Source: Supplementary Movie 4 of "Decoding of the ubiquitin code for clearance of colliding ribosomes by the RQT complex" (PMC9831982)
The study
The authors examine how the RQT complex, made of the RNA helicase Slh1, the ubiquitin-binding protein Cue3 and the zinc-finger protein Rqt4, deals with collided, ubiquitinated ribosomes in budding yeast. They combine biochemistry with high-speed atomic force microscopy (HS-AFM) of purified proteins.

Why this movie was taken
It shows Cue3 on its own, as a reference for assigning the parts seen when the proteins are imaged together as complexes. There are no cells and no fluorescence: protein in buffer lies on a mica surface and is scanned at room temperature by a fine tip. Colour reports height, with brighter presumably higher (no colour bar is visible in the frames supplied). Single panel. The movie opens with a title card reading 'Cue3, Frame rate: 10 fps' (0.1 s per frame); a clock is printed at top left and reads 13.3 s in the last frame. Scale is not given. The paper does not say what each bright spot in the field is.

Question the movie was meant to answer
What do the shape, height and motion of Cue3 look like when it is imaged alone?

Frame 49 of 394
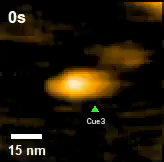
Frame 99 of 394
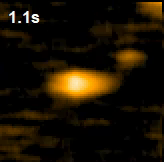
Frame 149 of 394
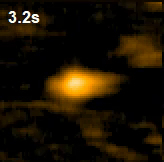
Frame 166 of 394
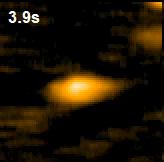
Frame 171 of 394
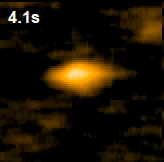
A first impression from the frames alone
A compact satellite stays within reach of an anchored Cue3 core for 13 s, usually with no visible linker. Seen: in nearly every scan a lower body lies roughly 18-47 nm from the core's peak, goes out and comes back repeatedly (0.8, 5.0, 9.6-10.3 s), and is met by brief low strands slanting from the core at 2.5, 5.9, 8.2 and 11.1 s. The core moves only 1-2 nm during most of these trips. Known: Cue3 is predicted to have folded parts joined by disordered sequence, and its CUE domain and C-terminal helical bundle are not resolved on the ribosome. Inference: this may be a folded domain on a long disordered leash, which would let Cue3 search a wide area for ubiquitin on collided ribosomes. Against this, the linker is mostly missing, the strands barely exceed background, and a neighbour is equally close.

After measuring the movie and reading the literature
A small blob hovers near a Cue3 molecule
In one movie a small, low blob stays about 18 to 49 nanometres from a still Cue3 molecule for 13 seconds, as a folded piece on a floppy leash might, but it shifts when a second molecule moves in, so what holds it is unknown.

Cue3 carries a folded N-terminal domain that grips Slh1, then a ubiquitin-binding CUE domain and a small helical bundle that cryo-EM cannot see, probably because they flex. If those parts roam on a leash, Cue3 on a surface should look like a dumbbell, as other disordered-linker proteins do by high-speed AFM. The paper instead describes Cue3 as a single globule and gives the long reach to Rqt4.

First, the limits. This is one molecule in one movie; no other supplied movie shows Cue3 alone. The deciding experiments cannot be run here, and the one available test of a link to the core went against it.

The companion itself is seen. In 133 of 134 scans a low body lies 18-49 nm from the core's peak (mean 32), about half its height. The core's SD is under 1 nm per axis, while the companion steps about 4 nm per scan, so it is not a fixed ghost of the tip. In the first 9.3 s it covers less ground than a free walk would (radius of gyration 6.6 against 12.1 nm, P=0.012); later the test is inconclusive (P=0.07). Mica binding and the field edge could contribute.

What holds it is untested. The geometry allows the helical bundle: a disordered 170-residue chain should average about 16.5 nm by the published law, against a 20 nm gap. But the gap to the neighbour is also about 20 nm. A visible path to the core is scarce: 6 of 93 early scans (surrogates 3.3%) and 1 of 38 late ones. Of the four strands the first reader listed, those at 8.2 and 11.1 s survive.

The first reader missed an event. At 9.4 s a bright neighbour enters the corner and the companion's track has its largest break, about 17 nm, while the core stays put. Afterwards a path to the neighbour appears in 11 of 38 scans (surrogates 4%). The neighbour may own it, push it, or smear toward it: the control somewhat inflates this contrast, their positions do not correlate afterwards, and the neighbour's brief entry near 5.7 s left no lasting shift. A second low body later appears at the left edge, so loose small bodies are possible.

So the observation is solid and the interpretation undecided: independent particle about 35%, core's own domain about 30%, neighbour's domain about 30%, artefact about 5%. These are judgements. In the text and figures I read, the paper does not report the companion, and Fig 3f is cropped to the core. Isolated Cue3 in a wider field, with and without the C-terminal bundle, would decide.

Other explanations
C. Independent low particle (fragment, contaminant, another molecule) loosely held on mica (about 35%). For: a second low body appears at the left edge after about 10.8 s, so such bodies are not unique to this core; a local corral needs no leash; the neighbour could have displaced it. Against: 133/134 scans in one neighbourhood; free walk P=0.012 early, though 0.07 late.
B. Domain of the neighbour (about 30%). For: shift in the same scan as the neighbour's entry; path to the neighbour in 11/38 scans (29%, surrogate 4%) against 1/38 to the core; at matched gaps of 17-20 and 20-24 nm, 40% of 10 and 25% of 12 to the neighbour, 0 of 9 and 0 of 13 to the core. Against: 0 of 9 at 24-30 nm; surrogate lines near the real satellite were excluded, which inflates the contrast; the satellite has a rightward lobe even before 9.4 s (0.21), so smear could mimic a bridge; satellite and neighbour x do not correlate late (r=0.27, P=0.21); the neighbour's brief entry near 5.7 s (124 px) left no lasting shift; it is mostly out of field for 2-9 s.
D. Scan artefact (about 5%). Against: the satellite steps about 4 nm per scan while the core stays still. Row flattening beside the core could hide a linker, so its absence is weak evidence.

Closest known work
Nearest: PMC9776203 (opened in passages): HS-AFM review of 'dumbbell' proteins (Hef, FliK, Atg1), two globules on a disordered linker, disordered height about 0.5 nm, and the reach law. Same kind of object; differs in protein and in that the linker is seen. Left as new: only that a small body accompanies one Cue3 core, ownership unproven.
PMC9831982 (source, opened): same movie, no satellite reported; Cue3 called one globular domain.
PMC9938168 (opened in passages): RQT cryo-EM; Cue3 298-360, 468-541 and 542-624 not visible, attributed to flexibility. Already suggests mobile parts; no imaging of motion.
PMC7608686 (opened in passages): human ASCC2-ASCC3 crystal; the complex with full-length ASCC2 did not crystallise and was trimmed to residues 1-434. No dynamics.
PMC8800115 (search result only, not opened): ASCC2 CUE binding K63 chains.
Five searches returned no other HS-AFM paper on Cue3 or ASCC2.

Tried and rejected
Mirror-line linker test: strong excess toward the core (0.063 against 0.016), but mirrored lines meet a different core shape and the satellite's own skirt leaks in; with surrogate satellite positions the bridge excess is small. Angular profile: before 9.4 s no lobe toward the core but one to the right; after, the lobes are on the right and neighbour side (0.133, 0.121) rather than toward the core (0.068). Corner signal against satellite distance before 9.2 s gives r=-0.50, but slow drift or satellite signal in the corner could cause it. Core and satellite step correlations are weak and inconsistent in sign (0.19, 0.19, -0.35, 0.25). Movie 6's low spot as a Cue3 satellite: not pressed, since Slh1's N-terminus explains it.

